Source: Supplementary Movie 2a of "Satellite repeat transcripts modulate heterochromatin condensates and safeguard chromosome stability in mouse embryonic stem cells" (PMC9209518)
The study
The authors ask what physical properties constitutive heterochromatin has in mouse embryonic stem cells, and whether RNA transcribed from major satellite repeats (MSR) affects its behaviour, organisation and chromosome stability.

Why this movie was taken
It is part of the basic live description of chromocenters, the nuclear bodies where heterochromatin of different chromosomes clusters. It shows a representative E14 mouse embryonic stem cell with doxycycline-induced TALE-MSR-mClover (green), a fluorescent protein that binds MSR DNA and so labels chromocenters. No RNA depletion is mentioned. Single panel, raw (unsegmented) signal, spinning disk confocal. The printed scale bar is 3 µm in the first frame and 2 µm in the last, so the magnification of the view changes. The supplement states one image every 2 min for 60 frames (2 h), compiled at five frames per second; the printed clock runs from 2 to 39 s, which does not match, so real timing is unsure.

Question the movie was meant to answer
How do individual chromocenters behave over time in a living cell, in position, shape and relation to their neighbours?

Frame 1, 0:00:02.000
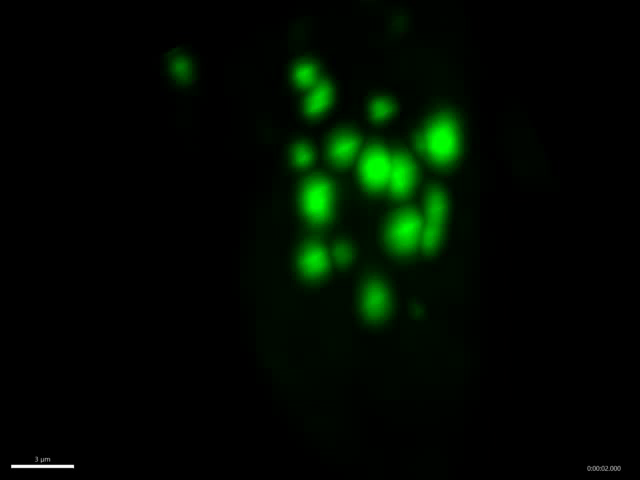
This mouse embryonic stem cell gathers the pericentromeric heterochromatin of different chromosomes into chromocenters. Mouse chromosomes carry their centromeres near one end, flanked by long arrays of major satellite repeats. From other work, these arrays are packed by H3K9 methylation and HP1 proteins and are also transcribed into MSR RNA. TALE-MSR-mClover binds the repeat DNA itself, so its signal follows the satellite arrays rather than a heterochromatin protein that could come and go. With no RNA depletion mentioned, the movie asks how chromocenters normally move, deform and meet: whether they fuse and round up like liquid droplets, or keep their shapes and identities like a gel or solid.

The nucleus appears to be in interphase, with its satellite DNA in roughly fifteen separate bodies, about 1 to 3 µm across, and little probe in the nucleoplasm between them. That is far fewer than the 40 chromosomes, so many bodies probably hold several arrays, and their unequal size and brightness suggest unequal numbers, although focal depth also contributes. Several chromocenters abut in pairs yet keep a dimmer seam; one narrow, two-lobed body lies along a rounder neighbour. These could be merging, separating or merely overlapping in depth. The isolated outlying focus probably belongs to another nucleus.

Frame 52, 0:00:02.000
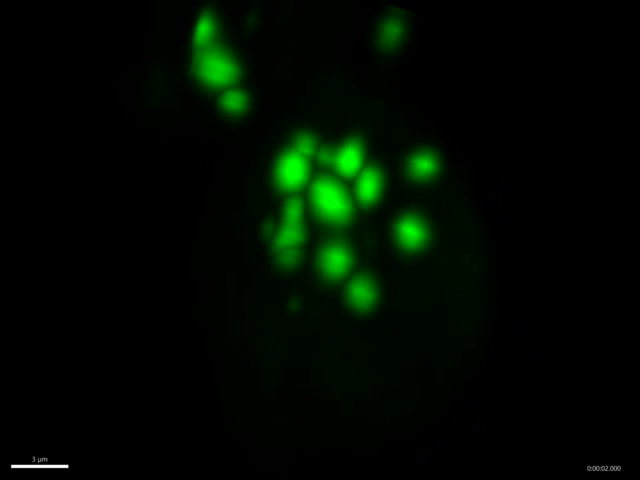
The chromocenters have not visibly rearranged here. The clock stays at 2 s while bodies shift sideways in a coordinated way and keep nearly the same height, so the view is turning around one fixed three-dimensional volume. The crossings are parallax, not motion, fusion or splitting.

The turn does resolve which contacts are plausible. The two brightest abutting chromocenters in the first view come apart as the angle changes, and the narrow two-lobed body clears its round neighbour, so both pairs were overlapping in depth. The narrow body stays elongated through several angles, suggesting a truly non-spherical heterochromatin domain, perhaps arrays joined end to end. Many others look compact from each side. A small body beside one bright chromocenter stays close throughout, as real neighbours would.

A correction: my count of fifteen probably included a neighbouring nucleus, because the upper group now swings outside the faint nucleoplasmic haze.

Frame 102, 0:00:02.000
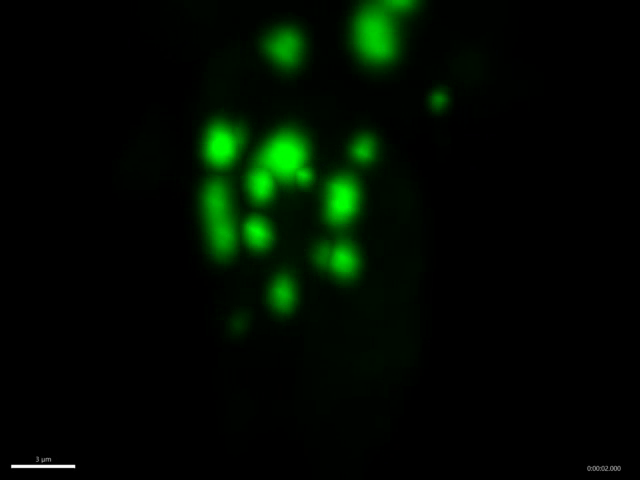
The chromocenters still have not rearranged: the clock stays at 2 s and the view keeps turning around the same volume. Two bright chromocenters blend into what looks like one mass partway through, then stand apart again, so a single-angle "fusion" later would need checking.

The elongated heterochromatin domain, about 4 µm long, keeps its shape, but a dimmer body that seemed to form its lower end separates as the angle changes. The domain is probably still several arrays held together, without having rounded up into a sphere. The small body beside one bright chromocenter is lost in the overlap, then shows again on that chromocenter's other side, still about 1.5 µm from its centre, as a real neighbour would. A second small body, which had only lined up with the other bright chromocenter, drifts well away from it.

Turned this way, the chromocenters line a signal-poor interior, with the elongated one near the edge of the nucleoplasmic haze. In other mouse cells they often sit against the lamina or nucleoli, so a nucleolus might fill that space, though none is labelled. The lower haze remains almost free of chromocenters, suggesting uneven clustering within the nucleus.

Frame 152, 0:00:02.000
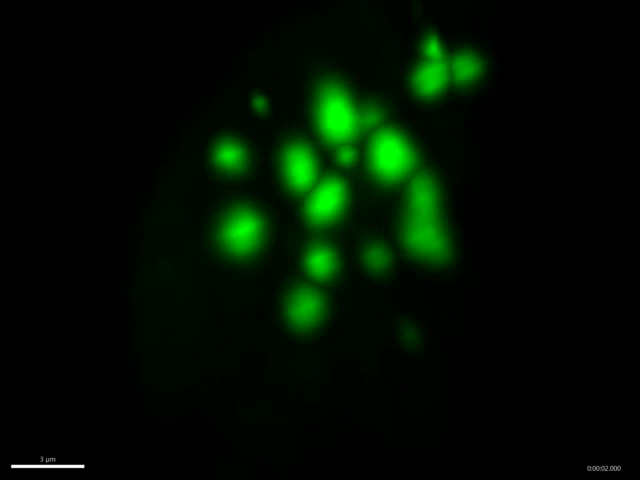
The chromocenters again show no rearrangement of their own: the clock still reads 2 s and the view turns further around the same volume while zooming in slightly. Apparent contacts form and break as bodies cross in depth, so none counts as fusion or splitting.

The elongated heterochromatin domain crosses to the other edge of the group and remains about 4 µm long, strengthening the case that it is truly extended. Its lower end now looks broader, making it wedge-like, but a dimmer body passes behind or in front of that end and may add to the width. A dim body stays beside one of the brightest chromocenters throughout this turn, making it a better candidate for a real neighbour.

My signal-poor interior now looks less certain: from this side, chromocenters project across it, so a nucleolus there is only a guess. The lower nuclear haze stays nearly free of chromocenters, supporting uneven clustering of satellite DNA.

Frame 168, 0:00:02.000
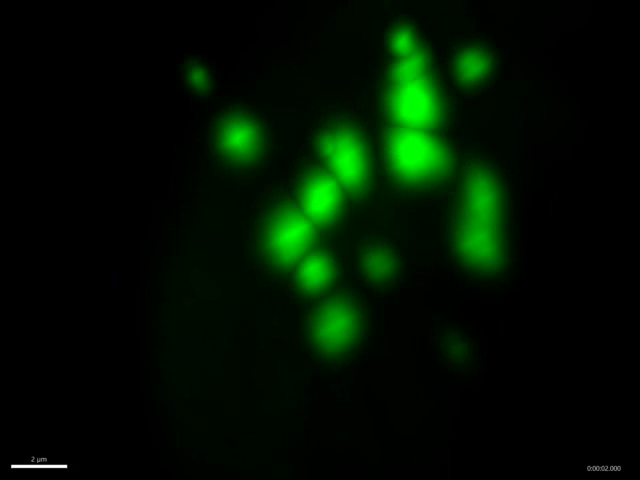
The chromocenters still show no rearrangement of their own: the clock remains at 2 s while the view turns and zooms in slightly. A small body passes across an oval chromocenter, disappears against it and reappears on the other side, so this is a crossing in depth, not absorption and release. The chain of chromocenters that now forms, and the stacking of the two brightest ones, come from the same change of angle.

A correction: the dim seams I noted at contacts appear wherever bodies overlap in this view, so they cannot show that touching chromocenters keep a physical boundary.

The elongated heterochromatin domain stays about 4 µm long but loses much of its wedge outline and looks more rod-like. Its lower end may be flattened, as an irregular cluster of arrays could be. The dim "real neighbour" is now hidden by the bright chromocenter beside it, leaving that contact unsettled.

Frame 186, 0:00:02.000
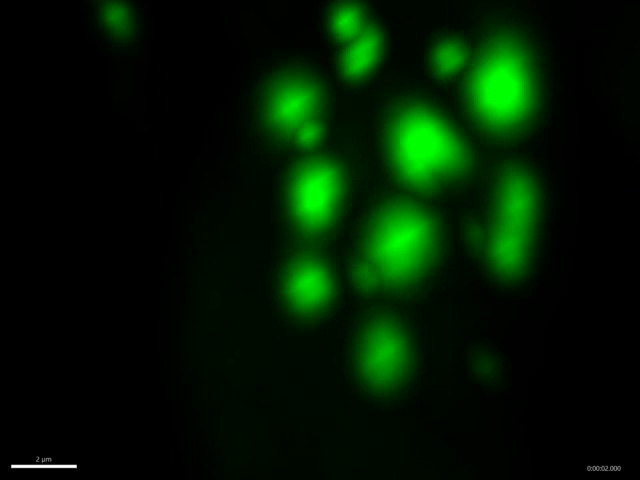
The chromocenters still show no movement of their own: the clock stays at 2 s while the view turns and zooms. The two brightest, stacked before, swing apart without any bridge of satellite DNA. An oval chromocenter slides against the lower of them, shows a seam, then blends into it, mimicking fusion by overlap alone.

The elongated heterochromatin domain now looks like an even rod, about 3.5 µm long and 1.1 µm wide, where its lower end had measured about 1.7 µm across from another side. A faint body emerges beside that end, but it has only about a third of the domain's brightness and could not have produced the earlier breadth. The lower end is therefore probably flattened and now seen edge-on, as a cluster of several arrays could be. The lower bright chromocenter keeps a tapered side even before the oval one overlaps it, so it too may be non-spherical; a shape held by cross-linked chromatin or an unfinished merger could explain this, and a static volume cannot separate them.

The two small chromocenters at the top stay together throughout this turn and are plausible neighbours of each other, but they lie beyond the nucleoplasmic haze and probably belong to an adjacent nucleus.

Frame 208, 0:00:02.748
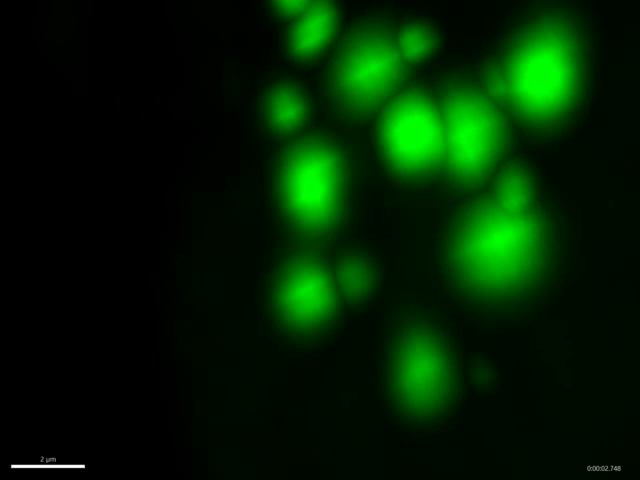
The chromocenters still show no behaviour of their own. The view completes a full circle, returning close to its starting angle at higher zoom, and the clock then begins to advance. At 2.748 s the picture is unchanged because the same volume is still on screen, so this stillness says nothing about whether heterochromatin is liquid or solid.

The completed turn settles some earlier ambiguities. The oval chromocenter that had blended into a bright one emerges on its far side, so it never fused. These two again look like a touching central pair, but the turn places them about 4 µm apart in depth. The bright one now looks compact, so the tapered side I called possibly non-spherical was probably the oval behind it. By contrast, the two chromocenters one above the other on the side of the group lie at almost the same depth, about 2.7 µm apart, so changes between them can be trusted more.

The elongated heterochromatin domain is not shortening: a large chromocenter, about 2.7 µm across, covers its lower part, leaving a tip that mimics a small body. A dim body reappears beside the brightest chromocenter, perhaps the neighbour lost earlier. Later changes from this view can be compared with this starting layout.

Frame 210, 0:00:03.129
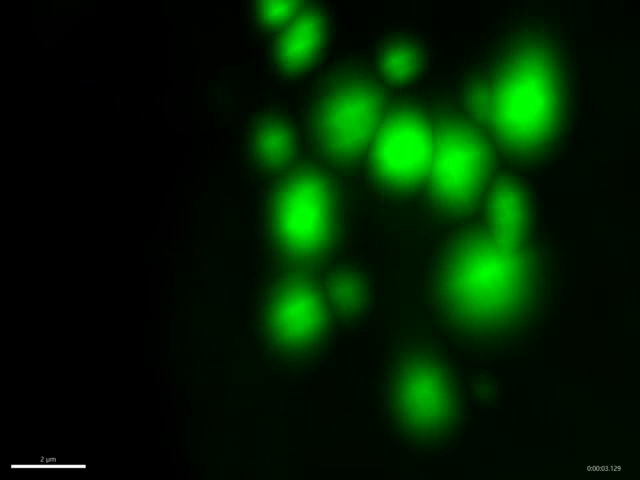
The whole nucleus appears to have shifted and tilted, carrying its chromocenters together, rather than any of them fusing or splitting. With the first new volume, nearly all the bodies move the same way, typically by about 0.5 to 1 µm, while the view seems to hold still. That shared step probably reflects movement of the cell or nucleus, or stage drift.

The chromocenters do not all shift equally, though. A large dim one travels about 1.3 µm, leaving the small body it had touched and closing on the bright chromocenter of the central pair, where a seam remains. The turning views put this large dim body several micrometres from the bright one in depth, so a slight nuclear tilt would move them unequally and the approach is probably only apparent. The central pair still looks joined, but its members were about 4 µm apart in depth, so their contact is also an overlap.

More of the elongated heterochromatin domain emerges beside the large chromocenter, probably uncovered rather than stretched. Most outlines are preserved, but one step cannot distinguish solid from slow liquid.

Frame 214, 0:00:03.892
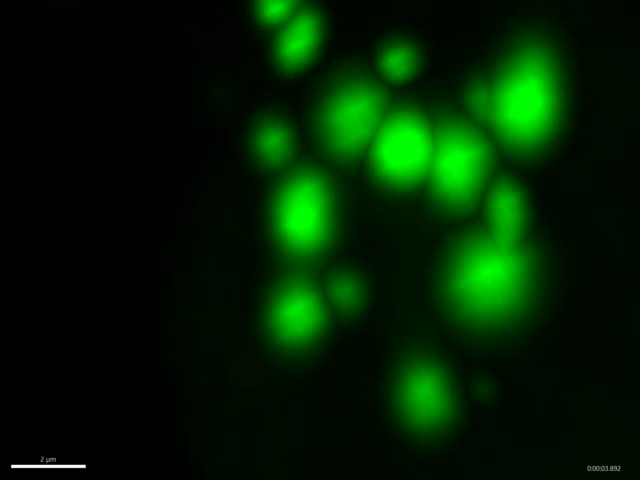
The chromocenters show nothing new here, because the picture is still the volume that appeared when the clock passed 3 s. The clock advances to 3.892 s, but the bodies stay in place apart from a very slight change of zoom. One clock second therefore probably stands for one acquired volume, or 2 min by the supplement, and this stillness is not evidence that heterochromatin is constrained.

The layout can still be read as one moment. The two side chromocenters that lie at similar depth remain separate bodies about 2.7 µm apart, with the signal between them falling to about a third of the dimmer one. The central pair looks joined, yet overlaps in depth, so the lack of merging there tests nothing. The exposed part of the elongated domain is narrow, as before.

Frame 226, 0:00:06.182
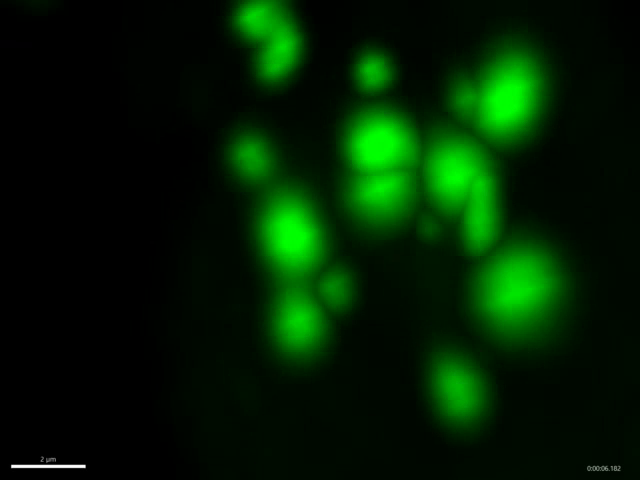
The nucleus appears to be turning and tilting in steps, carrying its chromocenters with it. The upper bodies shift one way and several lower ones the other, as rotation would produce. The picture changes in three abrupt steps with still stretches between them, three new volumes each held on screen.

The large dim chromocenter travels about 2 µm, from above and beside the bright central one to below it. They blend midway, then separate again, which fits a crossing at different depths, not fusion and fission. The central pair opens from about 1.2 to 2.3 µm, as expected if it was only overlapping.

The two side chromocenters behave differently. They draw in from about 2.7 to 2.3 µm, and the signal between them rises from about a third to half of the dimmer one. Because the turning views put them at nearly the same depth, a bridge of satellite DNA may be forming between them, though tilt may add to it.

The elongated heterochromatin domain emerges from the large chromocenter as a smooth rod about 2.3 µm long, its upper end still covered. It stays slender rather than rounding up, so it is probably held together internally, though slow relaxation remains possible.

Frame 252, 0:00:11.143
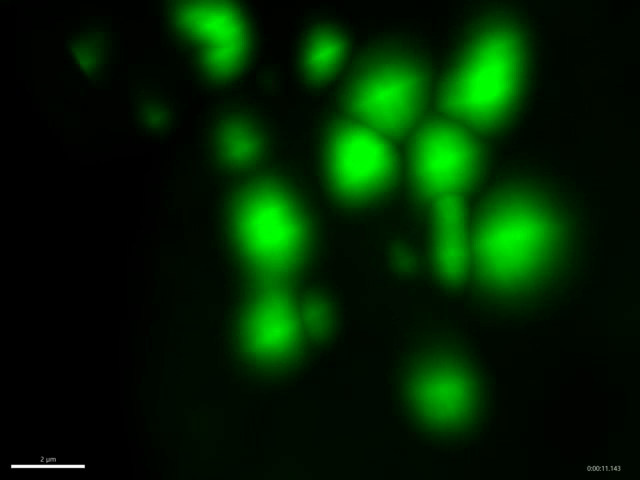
The nucleus appears to rock back rather than keep turning, and most chromocenters ride along. Across five new volumes the large dim chromocenter passes from below the bright central one to above it, reversing its earlier crossing, and a seam returns as they draw apart. That fits bodies at different depths in a tilting nucleus better than active movement along one path. Faint foci emerge beside the group, one sharply cut off, so material is probably entering the imaged volume; this favours real tilt or drift over a turned view.

The bridge between the two side chromocenters proves reversible. Their spacing widens from about 2.3 to 2.7 µm and the signal between them falls to about a third of the dimmer one, then recovers to half in the last volume. They probably touch, pull partly apart and touch again.

The small body beside the upper bright chromocenter loses its separate outline and becomes a taper. The turning views placed it only about 1.5 µm away in three dimensions, so real merging is plausible here, although overlap could still hide a gap.

The elongated heterochromatin domain clears its round neighbour and stays about 2.5 µm long and 1 µm wide, without rounding up. The two small bodies at the top stay together, but probably in an adjacent nucleus.

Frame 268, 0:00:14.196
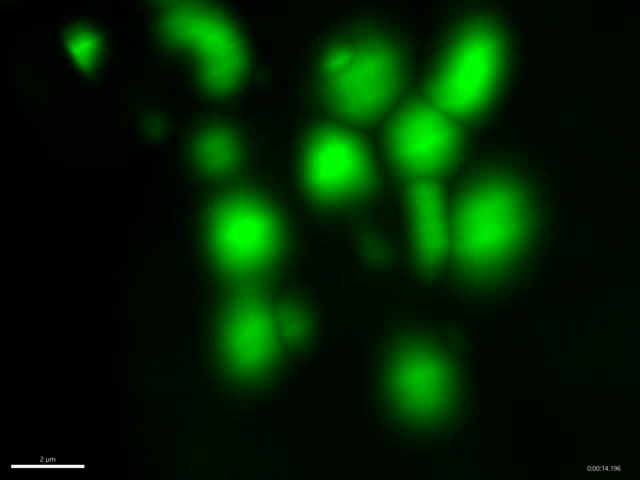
The nucleus probably keeps rocking, carrying its chromocenters to and fro, and none clearly fuses or splits. Three abrupt steps separated by still views probably mark three new volumes. The large dim chromocenter pulls away from the bright central one, closes on it again, then separates once more. The round neighbour of the elongated domain likewise drops away, then returns. Such reversals fit bodies at different depths in a tilting nucleus better than steady attraction or coalescence.

A small body touches the large dim chromocenter, parts from it, then ends up within its outline. It keeps its own edge there, so overlap is likelier than engulfment. The elongated heterochromatin domain holds a rod shape about 2.7 µm long and 1 µm wide, still without rounding up.

The two-lobed body near the top becomes a smoother crescent. Merging or deformation is possible, but a new viewing angle could do the same. The cut-off focus outside the group brightens, probably because more of it enters the imaged volume, again supporting real tilt or drift.

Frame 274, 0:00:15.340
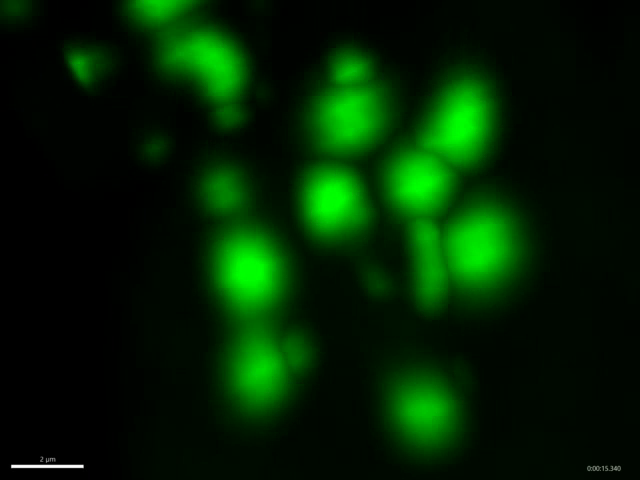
The nucleus appears to take one more rigid step, carrying its chromocenters together, and none clearly fuses or splits. The layout holds still at first, probably one volume kept on screen, then nearly every body shifts the same way by about 0.4 to 1.5 µm. The unequal distances fit bodies at different depths in a tilting nucleus, though independent movement could add to them.

The small body inside the large dim chromocenter's outline now stands clear at its edge, intact, which strongly supports the earlier overlap reading and argues against engulfment. The elongated heterochromatin domain remains a rod about 2.6 µm long, and the crescent keeps its curve, so neither is visibly relaxing toward a sphere. A small body appears at the crescent's lower end, more likely uncovered by the tilt than budded off. The chromocenter touching the central one broadens and gains a tapered corner; deformation is possible, but overlap or a new angle is likelier.

A bright body enters beyond the crescent as the cut-off focus dims, again fitting movement through the imaged volume.

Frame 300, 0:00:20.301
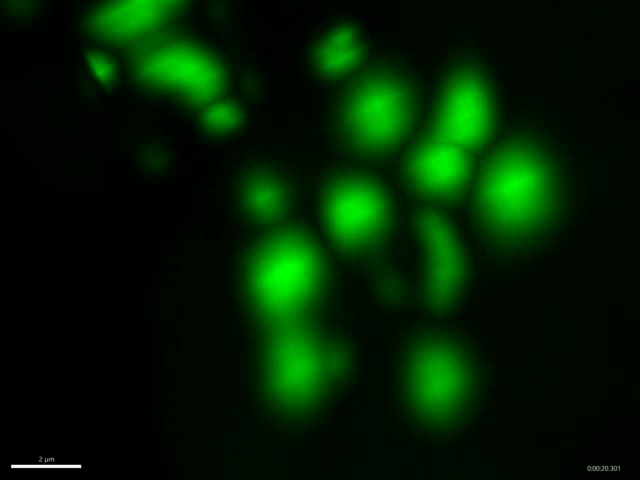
The nucleus probably keeps tilting and shifting in steps, carrying its chromocenters along, and none clearly fuses or splits for good. Five unequal steps, each a new volume, separate this view from the last.

The small body beside the large dim chromocenter passes along its upper edge to the other side and ends clear of it. It now shows two lobes about 0.6 µm apart with a dark line between them. They may be two abutting arrays uncovered as the body turns, though a true split cannot be excluded.

The round neighbour partly covers the elongated heterochromatin domain, then moves off, leaving a gap. Fully exposed, the domain is nearly 3 µm long, slender and bowed. Bending is possible, since a flexible chromatin chain could curve, but a new angle could show the same. It still does not round up.

The brightest chromocenter and the one above the domain's upper end close from about 1.9 to 1.5 µm and their seam grows shallower; real approach and tilt both remain possible. The two side chromocenters stay about 2.7 to 2.9 µm apart with a weak link for most of the interval, then draw in to 2.5 µm in the last volume as that link brightens. Their contact is probably intermittent. The small body at the crescent's end also stays there and brightens, favouring a true neighbour.

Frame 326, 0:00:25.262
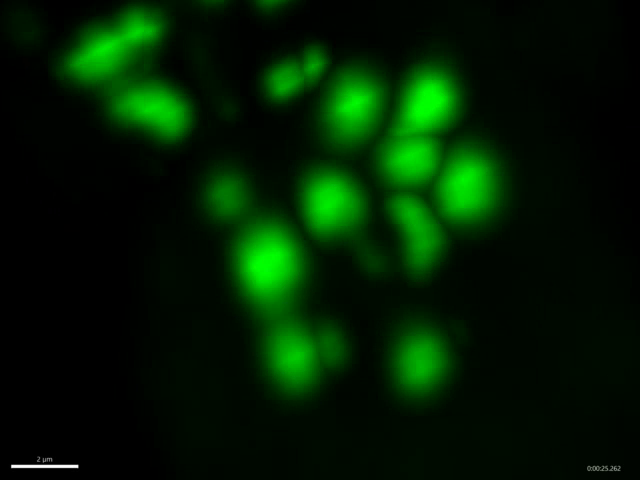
The nucleus probably keeps rocking, and its chromocenters crowd into new contacts. The group shifts one way, partly back and onward in uneven steps, while the spacing of its most distant members stays near 8.4 µm, so it is not shrinking as a whole.

The elongated heterochromatin domain varies between about 2.3 and 2.8 µm in length and ends near 2.6 µm, looking thicker. It partly recovers within the interval, so changing angle explains this better than steady relaxation. Its upper end now lies against the chromocenter above it, and the large outer chromocenter closes in beside them. Dark seams remain at each contact, though they cannot prove a physical boundary.

The bright chromocenter beside the domain gains a faint tail: the dim focus that lay apart from it draws closer and the gap between them fills. This may be a small satellite array joining a larger body, although overlap is possible. The link between the two side chromocenters fluctuates but stays above about 40% of the dimmer one, without a clear separation.

The two lobes of the small body move apart to about 1 µm between centres, supporting two arrays rather than one; a real separation is possible, but tilt could uncover the gap. The small body at the crescent's end fades and vanishes. It probably left the imaged volume, although overlap could hide it.

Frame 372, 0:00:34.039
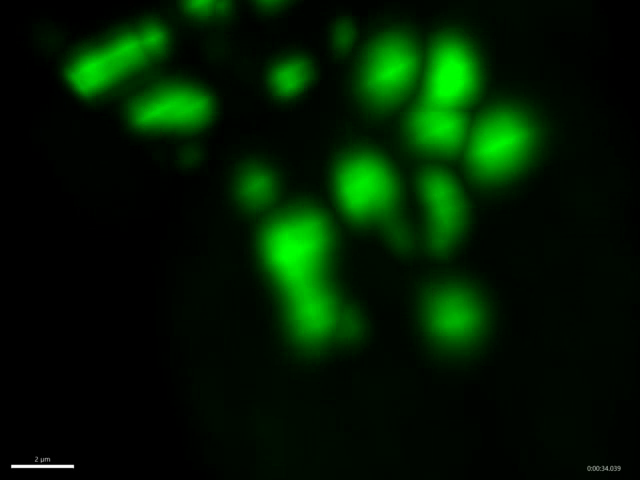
The nucleus probably keeps tilting in steps, but two side chromocenters now give the best fusion event so far. Their centres draw in from about 2.8 to 1.9 µm, the signal between them rises from under half to about nine tenths of the dimmer one, and their joint outline shortens by nearly a fifth, from about 5.0 to 4.1 µm. Their satellite arrays are probably joining, although the dumbbell has not rounded up. Tilt explains this poorly: more distant chromocenters crowd together midway and then return to their old spacings, while this pair keeps closing, and the turning views had put it at nearly one depth. A hidden gap below the optical resolution remains possible.

The elongated heterochromatin domain stays bowed, close to 2.7 µm long, so it is neither stretching nor relaxing toward a sphere. The large outer chromocenter moves away from it, undoing that apparent contact. The brightest chromocenter and its partner above the domain stay about 1.2 to 1.6 µm apart with a shallow seam, adjacent but not visibly merging. The faint tail of the neighbouring bright chromocenter becomes continuous with it, a second possible joining.

The small body's two lobes are now about 2 µm apart, both compact, and one has dimmed; this favours separate bodies, one probably leaving the focal range. A faint body reappears below the crescent, perhaps the one lost before, re-entering the imaged volume.

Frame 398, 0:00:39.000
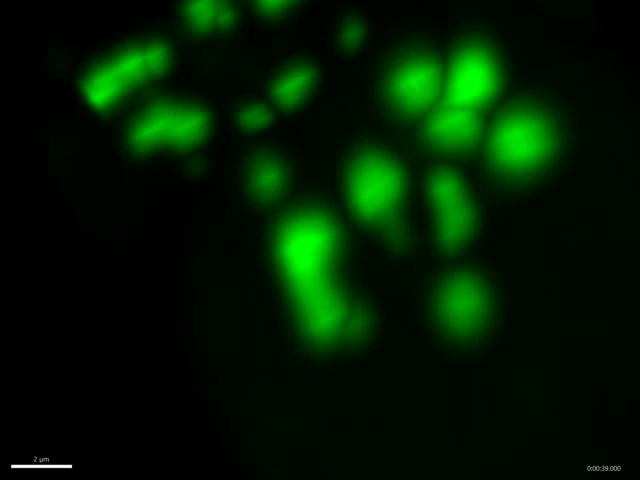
The joining of the two side chromocenters persists, but has not rounded up. They stay connected while the nucleus jolts by about 1 µm and drifts partly back through five new volumes. Their neck fills until the two peaks are hardly separated by a dip, and the dumbbell becomes a club nearly 5 µm long at its outer edge, or about 4 µm at half brightness, without further shortening. Their satellite arrays are probably connected but relaxing too slowly to become a sphere; exchange of material between the halves is not shown.

The elongated heterochromatin domain still keeps its bow, about 2.8 µm long. The brightest chromocenter and its partner hold their spacing and seam, with a third chromocenter now pressed against both, and the neighbouring bright one keeps its faint tail. Together this favours bodies that can touch and join yet hold their shapes, as a gel or very viscous material would, although slow liquid is not excluded.

The crescent gains a notch and a small body brightens nearby. Because bodies in that region are sharply cut off and lie outside the nuclear haze, both changes, and my earlier reading of the crescent's shape, may reflect the edge of the imaged volume and probably concern an adjacent nucleus.

